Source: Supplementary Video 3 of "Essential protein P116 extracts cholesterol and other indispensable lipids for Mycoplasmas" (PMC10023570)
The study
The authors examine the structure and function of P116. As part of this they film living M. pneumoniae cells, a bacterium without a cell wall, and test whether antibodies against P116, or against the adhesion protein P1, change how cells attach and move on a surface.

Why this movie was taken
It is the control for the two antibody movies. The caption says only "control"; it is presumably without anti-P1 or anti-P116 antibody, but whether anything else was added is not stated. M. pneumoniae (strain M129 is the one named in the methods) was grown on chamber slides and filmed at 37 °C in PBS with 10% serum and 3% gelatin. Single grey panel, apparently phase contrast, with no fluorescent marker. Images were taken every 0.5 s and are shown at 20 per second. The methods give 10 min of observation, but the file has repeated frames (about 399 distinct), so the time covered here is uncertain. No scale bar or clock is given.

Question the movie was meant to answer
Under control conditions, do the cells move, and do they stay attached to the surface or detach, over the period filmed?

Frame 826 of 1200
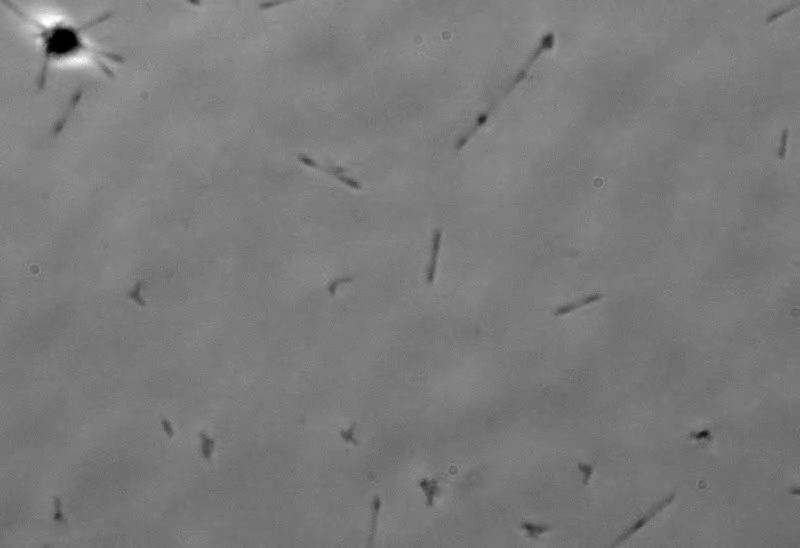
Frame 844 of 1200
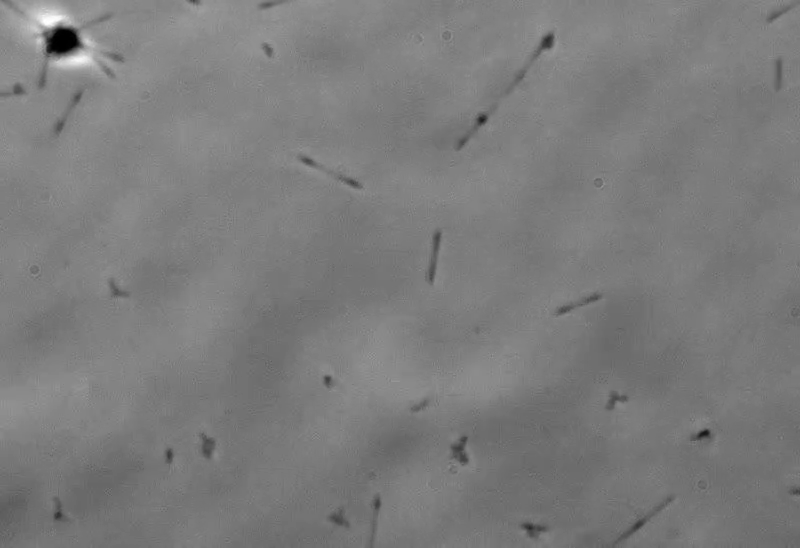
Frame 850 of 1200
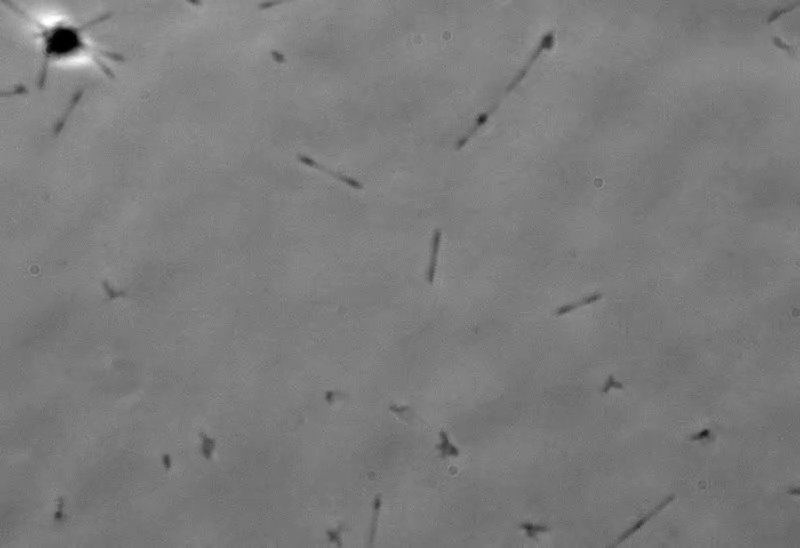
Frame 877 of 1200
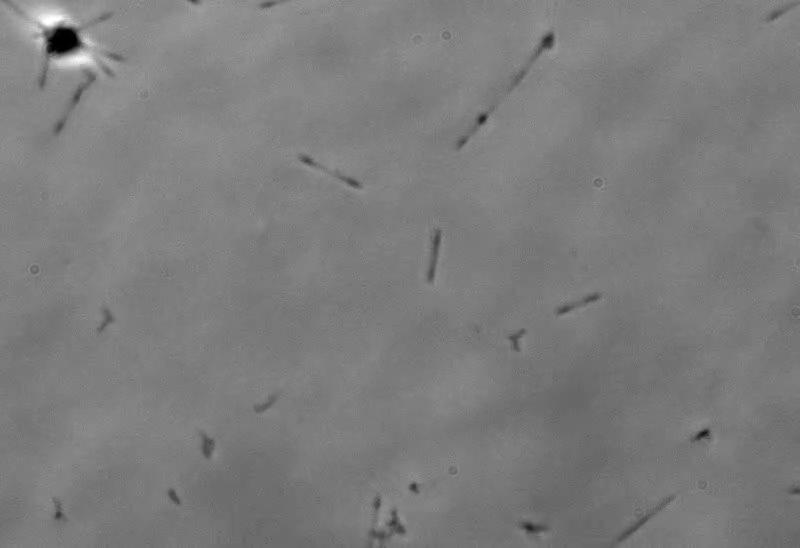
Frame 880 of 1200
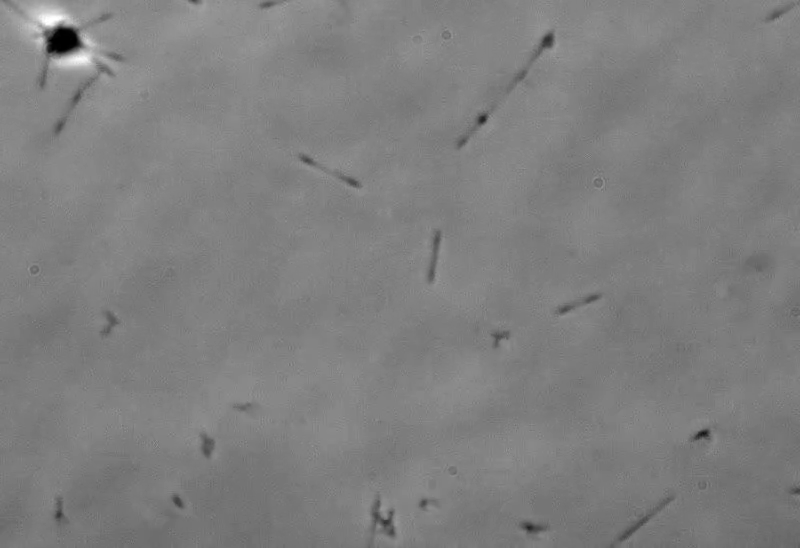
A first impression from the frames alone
One short glider appears to orbit a held cell by more than a full turn, always in the same sense. The sampled frames show a short cell left of the held cell (787-826), then below-left (844-880), below and to the right (890-924), right (958-967), upper right (992), directly above with a pause (1027-1069), left again (1129), and below again (1163-1198). This is one continuous counterclockwise path of about one and a quarter turns as displayed, mostly two to three short-cell lengths from the held cell and mostly not touching it. The notes report only separate arcs. Curved gliding is known in mycoplasmas, so the unusual part is the long circuit centred on another cell with a pause in it. Possible causes are intrinsic curvature of the gliding machinery, an unseen tether, or a patterned coating around the held cell; coincidence is also possible. Identity between samples is inferred from small, orderly steps.

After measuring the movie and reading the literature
Circling Mycoplasma: real loop, probably ordinary
One gliding Mycoplasma pneumoniae cell really does trace a loop and a third around a stationary cell, but the loop is off-centre, the same cell had just circled the other way on empty surface nearby, and a second site shows full circles with nothing in the middle, so an effect of the stationary cell is not needed, though one case cannot exclude it.

The first reader saw a short Mycoplasma pneumoniae glider that seemed to orbit a small stationary cell. The path is real, in one cell of one movie. I followed it through every kept frame from 711 to 1191 without a gap, and close-ups separate it from cells passing by. It winds about 470 degrees counterclockwise around the held cell and rests above it from about frame 1019 to 1067.

Whether the held cell has anything to do with it is another matter. Three results speak against a link. Just before the orbit the same cell looped clockwise through more than 400 degrees, radius about 13 pixels, 67 pixels to the side, around nothing visible. The orbit is off-centre: laps are centred about 21 pixels from the held cell, on different sides, and separation varies from 35 to 74 pixels. And of the three tracks in this movie that turn through a full circle or more in one sense, two enclose no held cell, with the nearest 159 pixels or more away. Those two share one site and may be a single bent cell, so the isolated control may be one animal-equivalent, and its circles are half as wide.

Three results speak for a link and should not be hidden. The glider turned more sharply when farther from the held cell (rank correlation 0.71 over 14 points); only 3.3% of random points inside the loop do as well, and two of three isolated tracks never did. The effect is not significant without three points, those at the start and just before the pause (0.42, p 0.20), and the samples are not independent. A random circle that clears all held cells encloses one only about 5% of the time, although this event was picked afterwards. And the wider radius has no isolated match. A slack tether, attraction or a local coating therefore cannot be excluded; they need a membrane dye and many fields.

The antibody movies do not decide it. With anti-P116, 4 of 24 mobile tracks turn by 150 degrees or more, without a convincing full circle; with anti-P1 almost nothing displaced was tracked.

The source paper counts motile and detached cells and does not describe path shape. M. gallisepticum under gelatin is reported to glide mainly in 'circles and bends' with short rests, and wild-type M. genitalium also rests briefly. Circling with a pause is thus known mycoplasma behaviour. What remains is one loop that encloses a held cell and one change in circling sense. The cause of the curvature is untested.

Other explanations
1. Slack tether or attraction to the held cell: about 10%. For: enclosure, and sharper turning when farther away. Against: radius varies twofold, centre shifts, the cell first looped elsewhere in the other sense, isolated circling exists. A membrane dye is needed; cannot be tested here.
2. Patterned coating or slime around the held cell: about 6%. For: same general region in both laps. Against: laps do not retrace (R 49 then 45, different centres). Cannot be tested here.
3. Tracking artefact, cells stitched together: about 1%. Against: gap-free small steps, passers-by distinguished.
4. Flow or drift: under 1%. Held-cell centroid scatter 1.2-1.9 px.
Pause: an ordinary rest is most likely; the image softens at that time, but the speed drop far exceeds this.

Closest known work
Nearest: PMC4207318 (opened), M. gallisepticum under gelatin; paths 'consisted mainly of circles and bends', movement 'interrupted by short resting periods'. Same: circling, bends, rests, similar assay. Differs: species; no cell in the centre reported in the passages read. What is left as new: one loop enclosing a held cell, and one reversal of circling sense, each n = 1.
PMC4833410 (opened): 18% of motile wild-type M. genitalium show short rests. It cites Burgos 2008 on terminal organelle curvature altering gliding; seen as a reference title only.
PMC8498583 (opened, passages): M. pneumoniae M129 20 s trajectories; no circling in the passages returned.
PMC4923136 (opened, passages): M. pneumoniae gliding review; none in the passages returned.
PMC11984735 (word search, no match). PMC1236621 not in the open collection.

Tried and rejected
Identity swap (rejected). Drift (held cell steady). First tracking run used a wrong held-cell coordinate; first antibody-movie runs failed or lost output and were redone. My first draft gave anti-P116 arcs up to about 350 deg; that track has a path of only 43 px at R 15.6 px, so it is wobble and is withdrawn. My first draft also treated several left-site tracks as several gliders; frames between tracks show merging with other cells, so they cannot be counted as separate cells. The unit of seven tracks turning over 150 deg in the main movie (of nine with path over 60 px) is therefore tracks, not cells; six are at one site. The focal track is excluded from those seven by the circle-fit filter (its net turn is -40 deg because the two phases cancel). Handedness statistics not attempted: few independent cells, and possible image mirroring.

